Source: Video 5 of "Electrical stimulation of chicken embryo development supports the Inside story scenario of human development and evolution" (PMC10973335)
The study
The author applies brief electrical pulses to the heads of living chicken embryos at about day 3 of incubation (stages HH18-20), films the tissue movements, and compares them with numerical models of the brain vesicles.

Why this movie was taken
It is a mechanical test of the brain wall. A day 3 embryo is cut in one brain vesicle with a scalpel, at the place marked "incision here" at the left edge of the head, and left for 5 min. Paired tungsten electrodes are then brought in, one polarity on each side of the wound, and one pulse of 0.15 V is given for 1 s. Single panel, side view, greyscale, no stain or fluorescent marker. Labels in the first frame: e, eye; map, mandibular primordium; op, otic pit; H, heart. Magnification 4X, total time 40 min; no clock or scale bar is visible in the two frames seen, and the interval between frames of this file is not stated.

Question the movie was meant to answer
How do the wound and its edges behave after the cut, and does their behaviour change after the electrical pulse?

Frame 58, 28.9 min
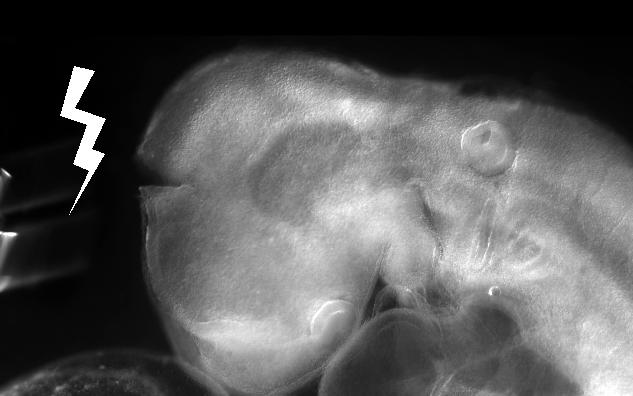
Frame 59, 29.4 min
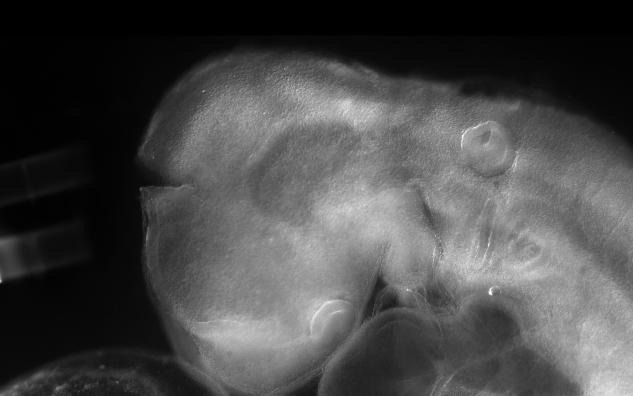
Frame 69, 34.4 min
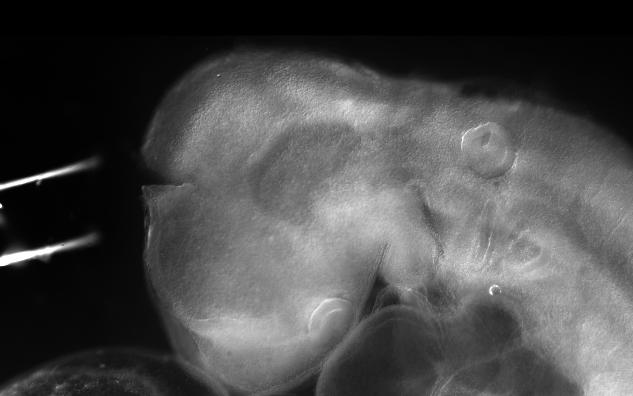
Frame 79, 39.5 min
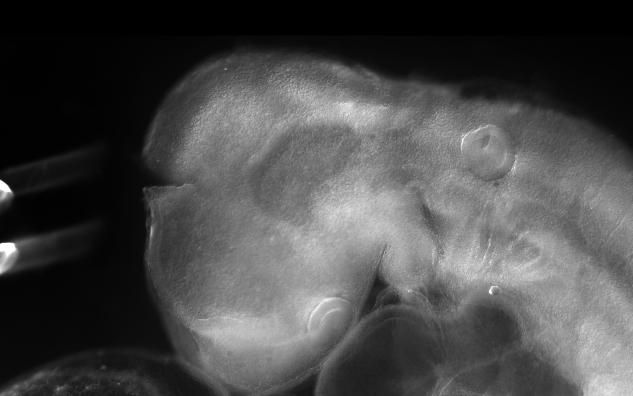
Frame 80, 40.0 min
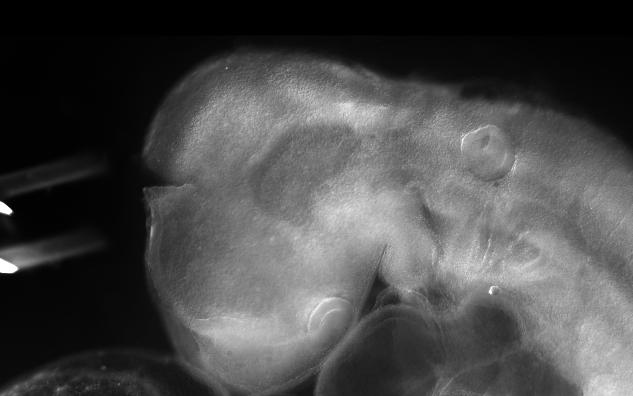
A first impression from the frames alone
The head bends backward in one hidden step, while the wound keeps almost the same shape. Seen: between the first pulse-symbol view and the first view with electrodes, midbrain and forebrain turn backward by several degrees more than the otic pit and trunk (measured in the notes). The pose then holds to the end without springing back, while the wedge between the lips barely changes. Inference: whatever moved the head acted mainly at the brain-hindbrain bend or on ventral tissue, not at the cut. A lasting pose without recoil fits a maintained contraction, a plastic change, or a released constraint better than a brief twitch. The step lies in a recording break, so pulse, handling and circulatory failure all remain possible.

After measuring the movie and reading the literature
Head tips back in an unfilmed gap
In one cut chick embryo the head bends back about 4 degrees on the trunk during the unfilmed gap in which electrodes are brought in, and afterwards no heartbeat can be seen, so this movie cannot say whether the pulse, handling or failing circulation moved the head.

What cannot be tested comes first: there is no film of the electrodes arriving or of the pulse, and no sham. The cause of the bend in this one embryo is therefore open.

What is seen is a real backward bend, all within the break between frames 57 and 58. The trunk turns 1.3 degrees, the otic pit 3.7, and the midbrain and forebrain 5.6 to 5.8. A second method gives a smaller head-on-trunk bend, 3.8 to 3.9 instead of 4.3 to 4.4. One affine map does not explain it, although a smaller eye and changed focus show that some roll is mixed in. The bend is spread between trunk, otic pit and midbrain, and its split depends on the method, so a hinge at the brain-hindbrain junction is not shown. The head does not recoil; it creeps about one degree further by frame 80.

The wound mouth hardly changes, 15 to 17 pixels, while its inner part opens from 2-3 to 8. The paper's widening is thus modest here and partly coincides with a focus change.

The heart was not in the first finding. Beating is visible before the cut and after it. In 20 of 20 frame pairs from 60 to 80 ventricle change is at or below 0.012, against 0 of 20 pairs from 36 to 56. Frames 58 and 59 are undecided, one earlier pair was almost as low without alignment, and background change also fell. I can say that no beat is detected, not when or why it ceased; a weak beat is not excluded.

The paper reports backward rotation in five of five bleeding embryos without current, and after handling. Here the incision break, without current, also gave a 2 to 3 degree bend, but once only, with a cut brain and a beating heart. Against pressure loss: no head-specific shrinkage, and in Video 12 the head turned while the heart area still moved. For the pulse: in Video 18 the head turned after a pulse with the heart area moving, fast at first and then flat, much as here. Three of five other movies show backward turning; Video 19 is unclear and Video 6 untestable. None of the three with measured heart motion loses it.

So the bend is real and of a kind the paper already describes. Fig. 5 shows the new pose without comment. What is left as new is its timing inside the break and the undetectable heartbeat afterwards. Together these make the stimulated wound a weak comparison with the healing wound of Video 6. Continuous filming through real and sham electrode placement, with heartbeat scored, would decide.

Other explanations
1) Direct electrically induced contraction (paper's view), about 35%. For: same direction; 16 of 19 stimulated embryos in the paper, at 0.02-0.1 V; Video 18 turns with the heart area still moving, 7.6 of 14.2 deg in the first interval measured and then a plateau, so a fast step and hold does not speak against a pulse effect. Against: unfilmed, no sham, no head-specific shrinkage; the paper's stated rate is up to 1.5 deg/min.
2) Repositioning or release by electrode placement, about 20%. For: ~30 px field shift, trunk turns 1.3 deg, eye scale -6.8%, focus changed. Against: rotation rises along the axis and one affine map misfits, but parallax from rolling a thick object was not modelled.
3) Projection or focus alone, about 5%.
Site of the bend: not a single shown hinge. Trunk-to-otic 2.4-2.8 deg and otic-to-midbrain 1.1-2.1 deg, depending on method.

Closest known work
PMC10973335 (opened, the source): nearest. Same backward rotation after pulse, bleeding and handling. Left as new: the pose step in Video 5 measured, its position inside the recording break, and no detectable heartbeat afterwards. PMC10586597 (opened at keywords; only the abstract matched): blood flow after the heart is stopped in day-3 chick embryos; nothing on flexure was found. PMC9674774: search opening only, not opened. Six searches of open-access titles and abstracts found no closer case.

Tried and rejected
Uniform shift/rotation/shear (misfit). Duplicate frames as the reason for a still heart: pixel noise remains (2.8) and electrodes change. Wrong heart box after the ~30 px shift: the full map also shows no beat. Withdrawn from my first version: 'turning in 4 of 5 movies', 'no beat throughout 58-80', 'bend shared about equally', and the argument that the plateau speaks against the pulse. Video 6 as flexure control: view changes. A check failed part-way and was rerun.

